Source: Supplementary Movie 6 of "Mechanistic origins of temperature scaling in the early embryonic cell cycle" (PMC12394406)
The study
The authors film early embryos of several cold-blooded species at controlled temperatures, measure the timing of the early cell cycles, and use mathematical models and frog egg extracts to study how that timing depends on temperature.

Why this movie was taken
It is one of the zebrafish (Danio rerio) recordings in the comparison between species. Several embryos are filmed together by time-lapse microscopy in a temperature-controlled chamber at 30 ºC; a companion movie was taken at 20 ºC. No fluorescent marker, mutation or drug treatment is mentioned. It is a single view, with some embryos cut off by the frame edge. The clock at top left reads h:min and runs from 00:00 to 01:24 over 169 frames, so about 30 s per frame; playback is 10 frames per second. The paper does not say whether clock zero is fertilisation. No scale bar is given. Events were scored by eye; once an embryo had several cells, the moment its earliest cell began to divide was taken as the cleavage time.

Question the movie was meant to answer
At 30 ºC, when does each early cell division begin in these embryos, and how long are the intervals between divisions?

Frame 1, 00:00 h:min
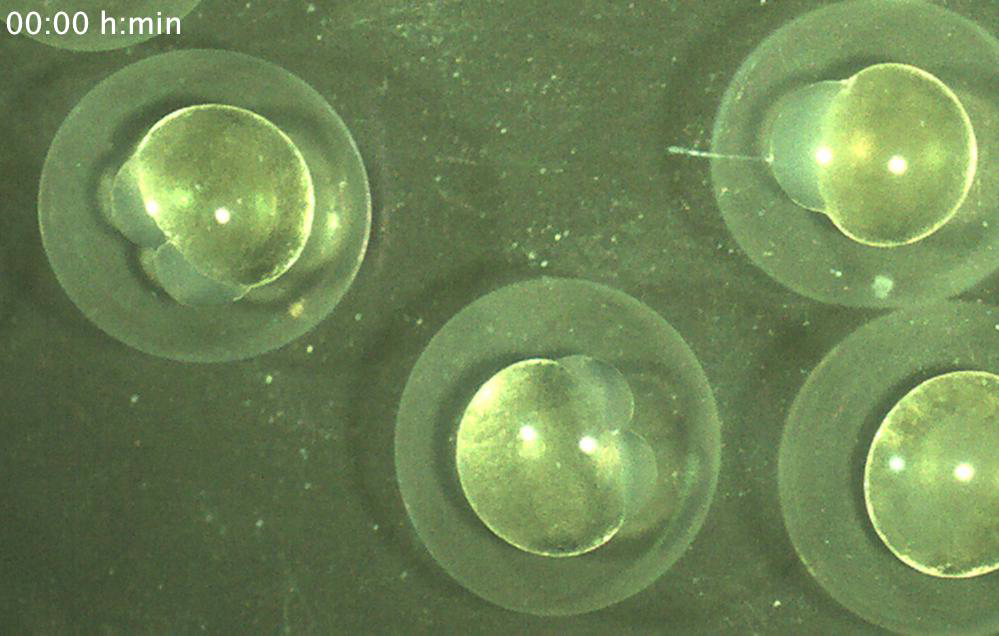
Each zebrafish embryo is a cap of clear cytoplasm, the blastodisc, sitting on a large yolk that scatters light strongly, and it floats in perivitelline fluid inside a transparent chorion. Zebrafish cleavage is meroblastic: furrows cut the cap but not the yolk, so the early blastomeres stay open to it below. From other work, these first cycles alternate rapidly between DNA replication and mitosis, with almost no gap phases and little transcription. Maternal cyclin B and Cdk1 drive mitotic entry, and APC/C-triggered cyclin destruction drives exit. Because enzymes set that rhythm, temperature should set its pace, and the movie uses each new furrow as a readout of the oscillator at 30 ºC.

Cleavage has already begun: in two embryos a deep cleft separates two rounded lobes of the cap, so they have at least two cells. Fainter outlines behind the lobes in the enlarged embryo could be a second pair or just refraction. The embryo at upper right shows a single smooth dome, which could be one undivided cell or blastomeres lined up along the view. The cut-off embryo at right shows only yolk, so its stage is unknown. Clock zero therefore cannot be fertilisation for the cleaved embryos, and only intervals between later divisions are measurable.

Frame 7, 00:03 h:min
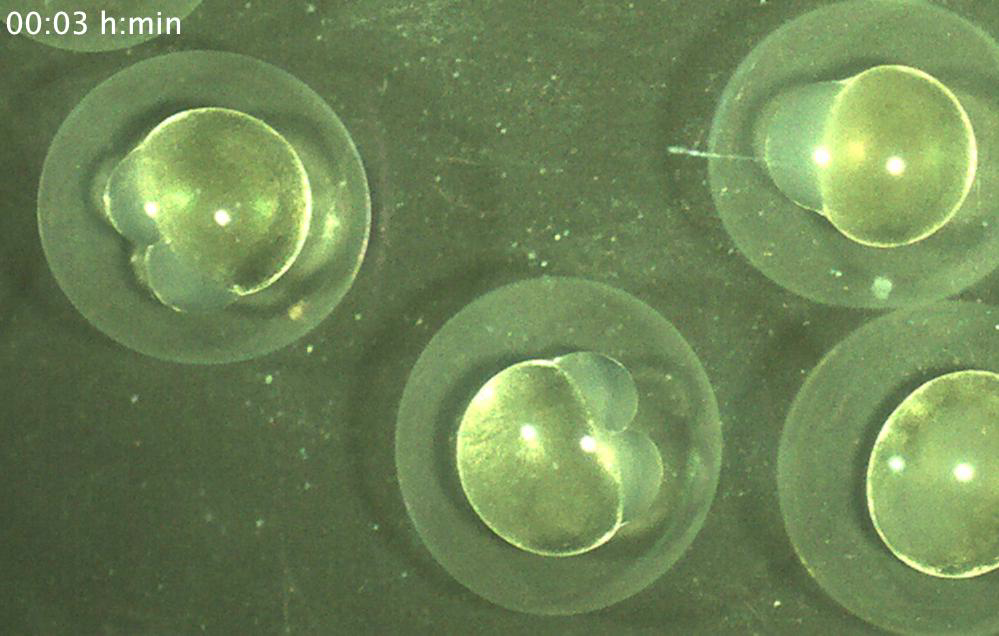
No new furrow is clearly visible, but the blastomeres are changing shape within the cycle. In both embryos with a cleft, the two lobes gradually swell outward and become rounder. In the lower, central embryo the yolk beneath them also flattens, giving a straighter boundary. The uncleft-looking cap at upper right goes the other way: it begins as a knob with a slight waist above the yolk, and the waist becomes shallower as its flank slopes more evenly onto the yolk, so it is probably relaxing already.

The two rounding embryos face different ways, which argues against simple rolling, although a slight turn could contribute, especially at upper left. Cortical actomyosin tension is probably rounding their cells, perhaps as they finish the last cytokinesis or approach the next mitosis; the frames cannot tell which. Cytoplasm may also be flowing from yolk into cap. In other work on zebrafish eggs, cell-cycle-linked actin waves drive this separation, pulling cytoplasm toward the animal pole and pushing yolk granules away. If the upper-right cap shares the same shape cycle, it is at a different phase.

Because the visible clefts predate the recording, this interval provides no new cleavage onset to score.

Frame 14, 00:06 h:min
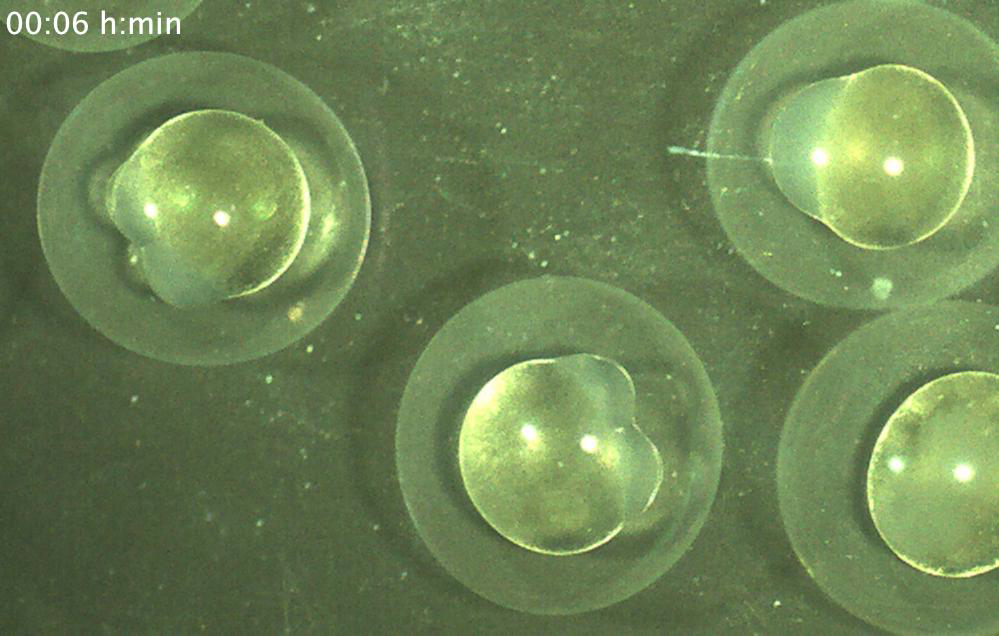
The blastomeres are now relaxing: the rounding of the previous minutes reverses, with no new furrow. In the lower, central embryo the two lobes sink from near-spheres into a low double mound, the cleft between them becomes shallower, and the flattened yolk bulges back toward the cap. The upper-left embryo changes the same way, its lobes flattening as its yolk rounds out. The cap at upper right slopes more gently into its yolk and stays undivided in outline. The change is gradual.

Loss of cortical actomyosin tension would explain this, because softer cells spread over the yolk. Neighbours may also be pressing together along the existing furrow, making it shallower without undoing the division. The reversal weakens steady cytoplasmic inflow as the main cause of the earlier swelling and favours a shape cycle, probably tied to Cdk1 activity. Relaxation after cytokinesis, during interphase, is plausible, but no nuclei are visible to confirm the phase. There is still no cleavage onset to score.

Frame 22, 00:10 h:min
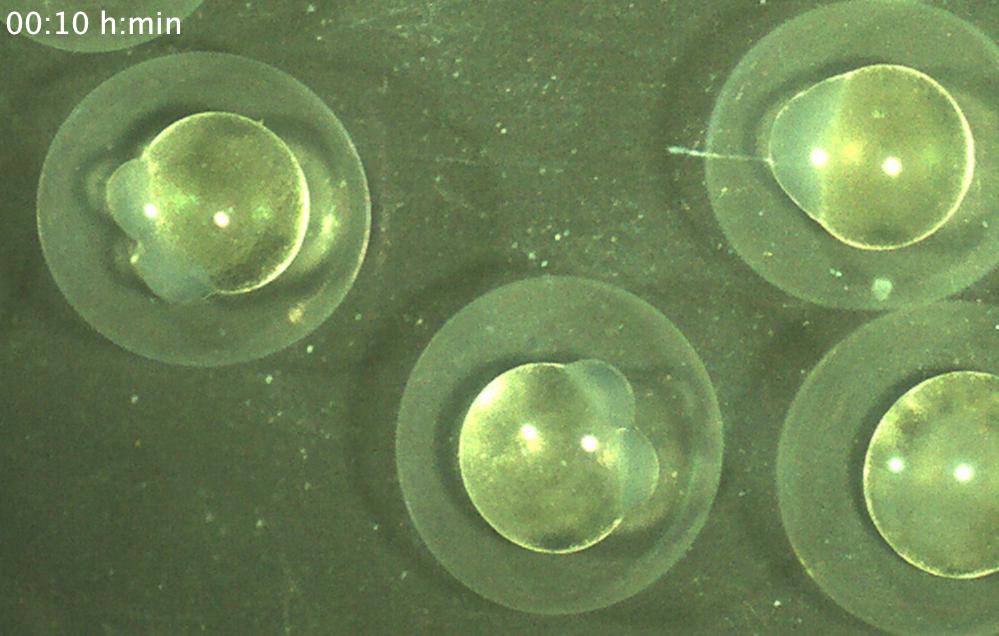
The blastomeres of the two cleft embryos are tightening again, so the relaxation of the last note was one phase of a repeating shape cycle. In the central embryo the lobes stay low until about 00:08-00:09, then begin to round up: each meets the yolk at a sharper notch, and the cleft between them deepens. The upper-left embryo follows, its upper lobe now bulging clear of the yolk. The cap at upper right has not joined them: it is still relaxing, and by about 00:09-00:10 it forms an even cone that slopes onto the yolk with almost no waist, undivided in outline. Its shape cycle therefore runs a little behind, or its orientation shows a different part of the same change.

Rising cortical tension would explain the rounding, and cytoplasm moving up from the yolk could add to it. Mitotic rounding before the next cleavage is one possibility; recovery of tension after a division hidden from this view is another. A new furrow would help decide, but none is visible. The deepening cleft is the old boundary, so it should not be scored as cleavage onset.

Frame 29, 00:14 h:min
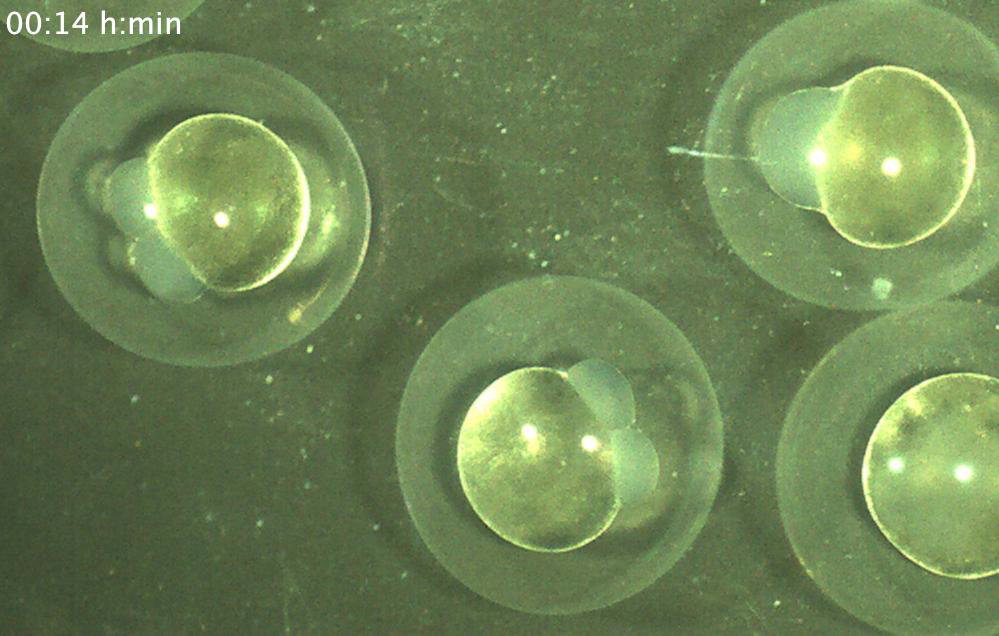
The rounding begun in the last interval continues to a stronger state, and the cap is now pulling itself off the yolk in all three side-view embryos. The upper-right embryo shows it best: between about 00:10 and 00:13 its cone becomes a broad, blunt knob, with a waist forming where cap meets yolk, while the yolk beneath rounds up. The tightening takes only about 3 min, whereas its relaxation had lasted throughout the preceding 9 min. In the central embryo both lobes bulge more distinctly and flatten the yolk under them, and the upper-left lobes also stand out more sharply.

A tense blastomere cortex, drawing in around the cap margin, would explain this, and cytoplasm streaming up from the yolk could enlarge the cap too. The waist follows the cap-yolk border, so it is not a cleavage furrow. No new furrow is visible, though one running across the line of sight would be hidden.

In the central embryo this strong rounding comes about 11 min after that near 00:03, so the two are probably the same phase of successive cell cycles.

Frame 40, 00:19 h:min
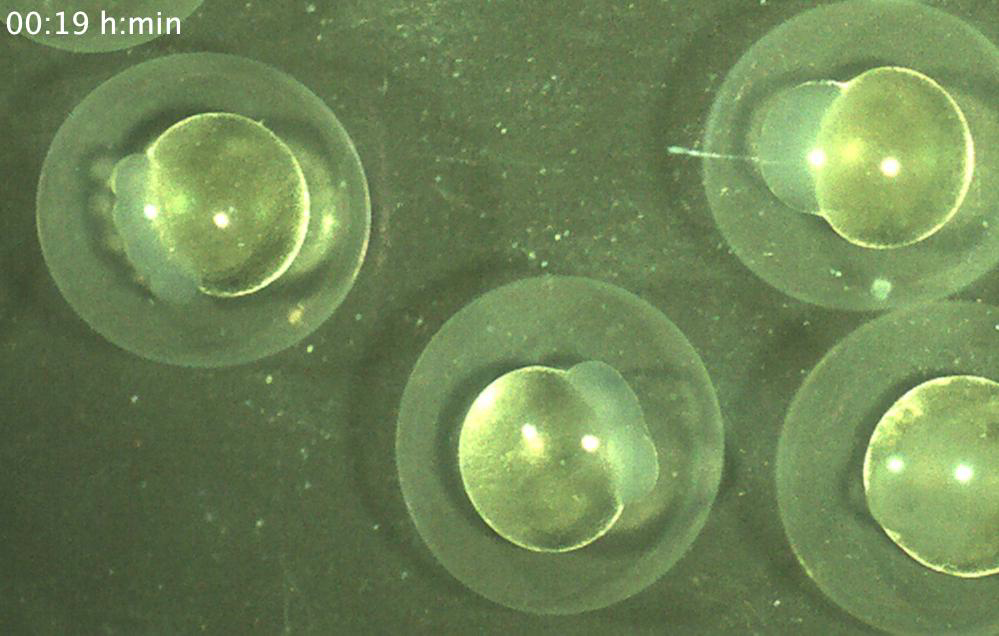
The blastomeres are relaxing for a second time, closing one full turn of the shape cycle. In the central embryo the two lobes stay rounded until about 00:16, then sink quickly, so by 00:19 the cleft is only a shallow dip in one broad mound. The upper-left lobes flatten over the yolk on a similar schedule. Falling cortical tension and closer pressing of neighbouring cells would explain this; the old division is not being undone. The upper-right cap changes more slowly: its waist becomes gradually shallower.

Strong rounding near 00:04 and 00:15, and low mounds near 00:08 and 00:19, suggest a period of roughly 11-12 min. That supports one round of shape change per cell cycle, probably paced by Cdk1, though two turns give only a rough estimate.

At about 00:19 the upper-left blastomeres probably begin to divide. A notch appears in the outline of the former upper lobe, away from the old cleft, which is nearly flat by now. Its new position makes a furrow likelier than an old boundary reopening, so 00:19 is a probable cleavage onset. The notch is still shallow, and a blastomere behind the first row could look similar.

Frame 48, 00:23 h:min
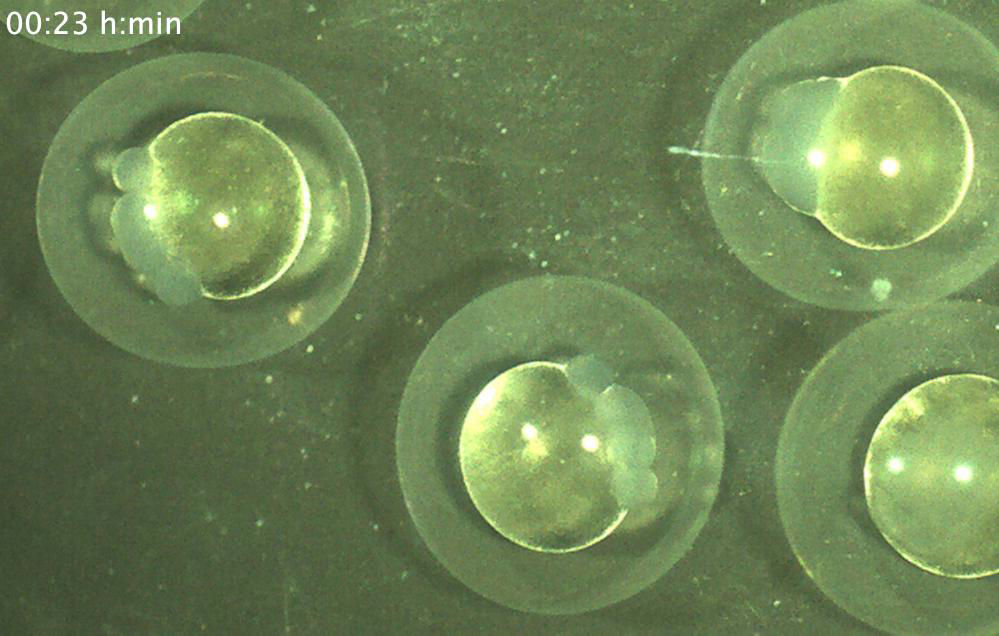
The blastomeres are dividing, giving the clearest cleavage onset so far. In the central embryo, a notch cuts into the lower lobe by about 00:20-00:21 and another into the upper lobe by 00:21. Both deepen fast, within two minutes. Contractile actomyosin rings and added membrane probably drive them inward. The middle lobe spans the old cleft, so it is probably two inner daughters pressed together, making a row of four. That fits third cleavage to eight cells, if a second cleavage ran hidden across the view during the previous low mound. In the upper-left embryo, the notch of 00:19 deepens until a small lobe pinches off, so that was early furrowing and this embryo divides a minute or two ahead. The upper-right cap tapers again, with no visible furrow.

Because furrows follow the low mound, relaxation precedes cleavage and rounding probably accompanies or follows it, which argues against mitotic rounding as the cause. In starfish oocytes, Cdk1-cyclin B holds RhoA and myosin contractility down until mitotic exit, and frog eggs relax on entering M phase and contract on leaving it [PMC5636809], which would explain this order.

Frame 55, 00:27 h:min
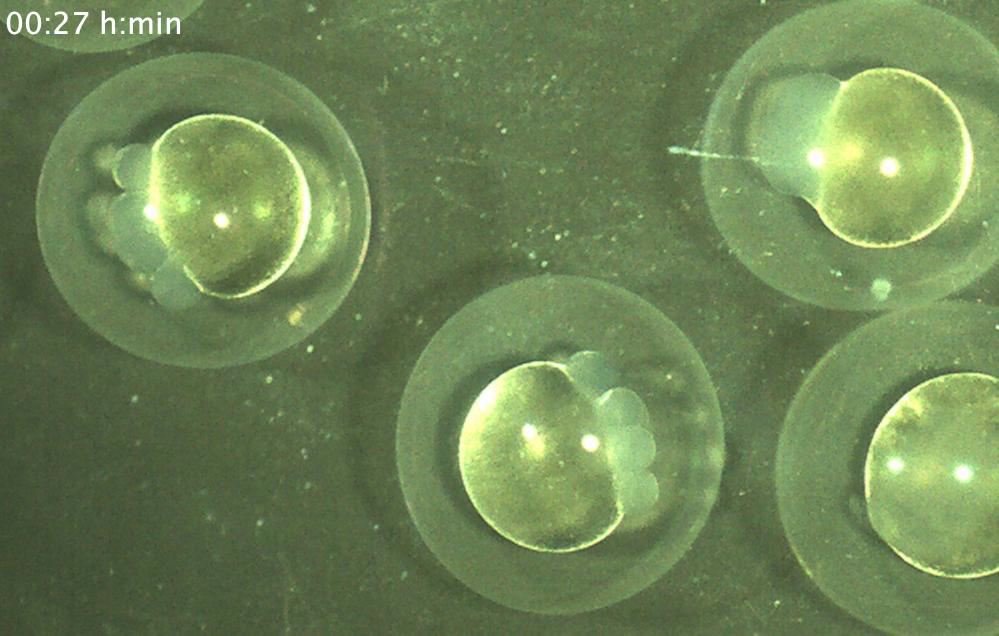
The new blastomeres are rounding up after cleavage, which supports the order of mound, furrow, then rounding. In the central embryo, the broad middle lobe resolves into two from about 00:25, completing the predicted row of four. Its new notch is probably the old first-cleavage boundary reopening as the inner daughters pull into separate domes, so it should not be scored as another division. A second outline behind the top lobe fits a rear row and therefore eight cells, but does not prove it. In the upper-left embryo, the lowest lobe also separates clearly from its neighbour.

The yolk flattens beneath the central cells, while the upper-right cap tightens from a cone into a blunt knob with a waist, starting at about 00:25. Cortical actomyosin tension, restored after mitotic exit, probably drives this. That cap began the same change at about 00:10, and its most tapered moments, near 00:09 and 00:24, are also about 15 min apart. This flank is easier to time than the lobes, so the cycle may be closer to 14-15 min than to 11-12 min. The cap still shows no furrow.

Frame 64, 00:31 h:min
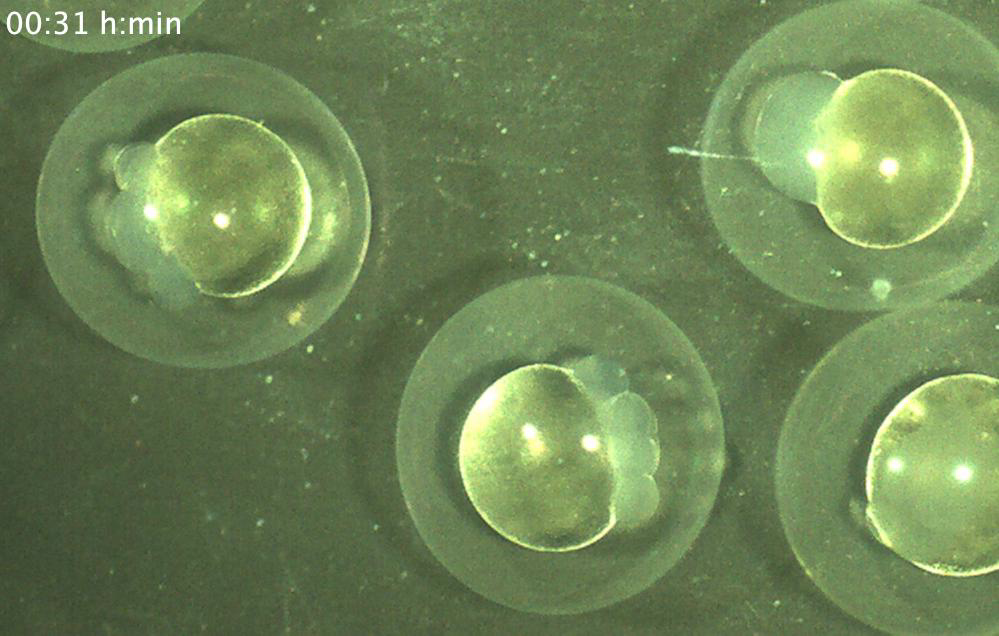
The blastomeres are relaxing for a third time, probably approaching the next division. In the central embryo, the three clearest cells of the row keep their boundaries but gradually spread and press together: their outer notches become shallow and the separate domes begin to merge into one low, scalloped mound. The upper-left cells also settle over a rounder yolk, and their gaps narrow. The upper-right cap smooths from a blunt knob into a rounder dome, keeps its waist and shows no furrow.

The central cells still stand apart, so their lowest point has not been reached, although 12 min have passed since the mound of 00:19. That again favours a cycle longer than 12 min. If high Cdk1 is restraining cortical contractility, relaxation should give way to furrowing at mitotic exit. With the 14-15 min spacing of the upper-right cap, the next cleavage would be expected around 00:33-00:34 in the upper-left embryo and 00:34-00:36 in the central one; none is visible yet.

In the cut-off embryo at right, a small clear bulge beside the yolk becomes more distinct. It is probably the edge of a cap otherwise hidden by orientation, so it cannot be scored as a division.

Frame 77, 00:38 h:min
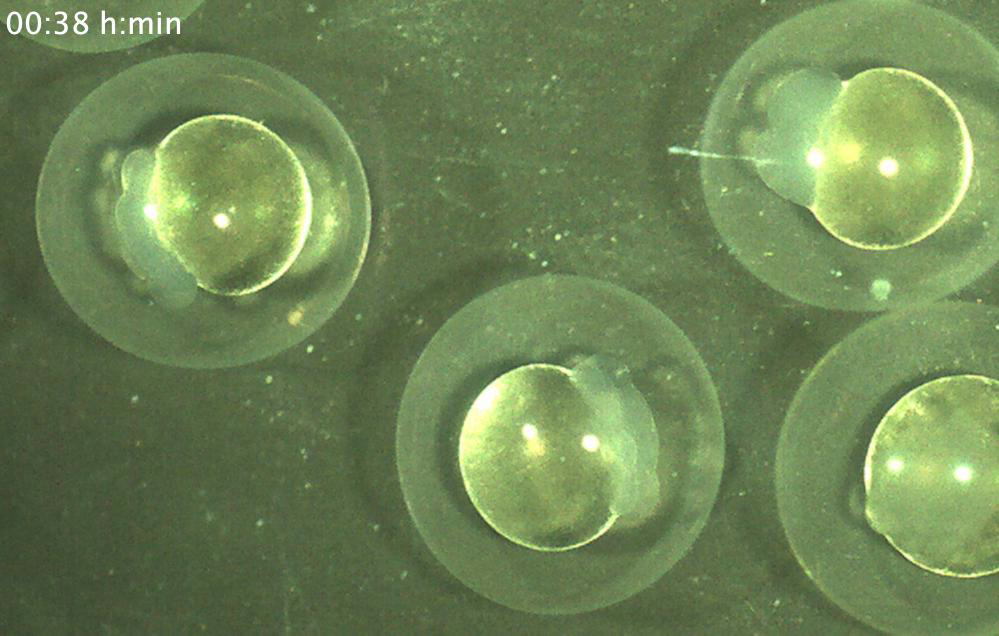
The embryos pass through another cleavage, probably the fourth. The upper-left embryo goes first: from about 00:32-00:33 the outlines of its lobes become double, and the two contours move apart. In the central embryo, the row of cells flattens until its outer notches nearly vanish, then from about 00:35 a scalloped boundary appears inside the cap, running along the row, and is clearer by 00:38. In known zebrafish cleavage, the fourth division cuts parallel to the long axis of a two-by-four array, making four-by-four. Here it would add cells in depth rather than notches in the outline, so I read each new contour as a row of daughters overlapping another. Existing rows becoming visible through a slight turn remains possible.

The upper-right cap also changes at about 00:35: a dent appears in its smooth dome, and by 00:38 a notch separates an upper lobe from a lower one. The dome had stayed smooth through two earlier rounds of tightening, which favours a new furrow, but this cap has been tilting slowly, so an older boundary could have turned into view.

Measured from the furrows of 00:19 and 00:20-00:21, the intervals are about 13-14 min in the upper-left embryo and 14-15 min in the central one. The lag of the central embryo persists, as independent clocks of similar period would give.

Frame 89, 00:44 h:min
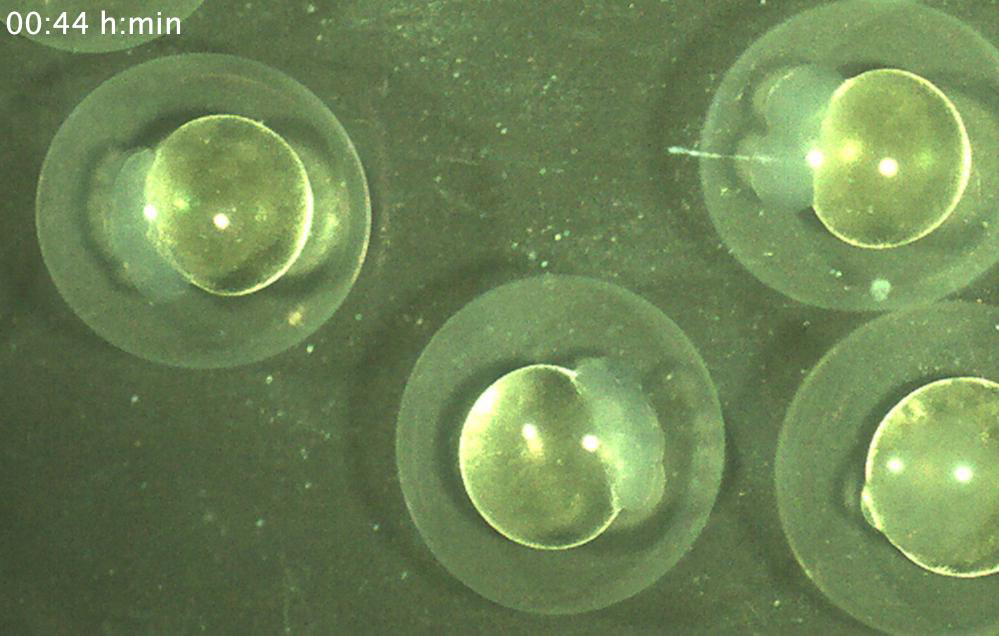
The blastomeres move through another round of the shape cycle, rounding first and then relaxing. In the upper-right embryo, the notch seen at 00:38 deepens into a broad cleft, deepest at about 00:39-00:42, leaving two rounded lobes; by 00:44 it is starting to fill. The cap margin, most tapered near 00:39-00:40, pulls in sharply where it meets the yolk by about 00:42. Restored cortical tension after mitotic exit probably drives both. The two lobes are large, so this could be a delayed embryo with few cells, or a boundary between stacks of smaller cells opening. I would therefore treat this cleft as a possible cleavage, not a certain one.

The upper-left cells go the other way: their separate outlines fade after about 00:41, and by 00:44 they form one smooth, low cap over a rounder yolk. In this embryo a low cap came just before the divisions near 00:19 and 00:32-00:33, so at 13-14 min spacing another division is due within a minute or two, and cortical contractility is probably low again. The central cap keeps a finely scalloped edge, with small bumps that fit more, smaller cells, but no new furrow onset stands out.

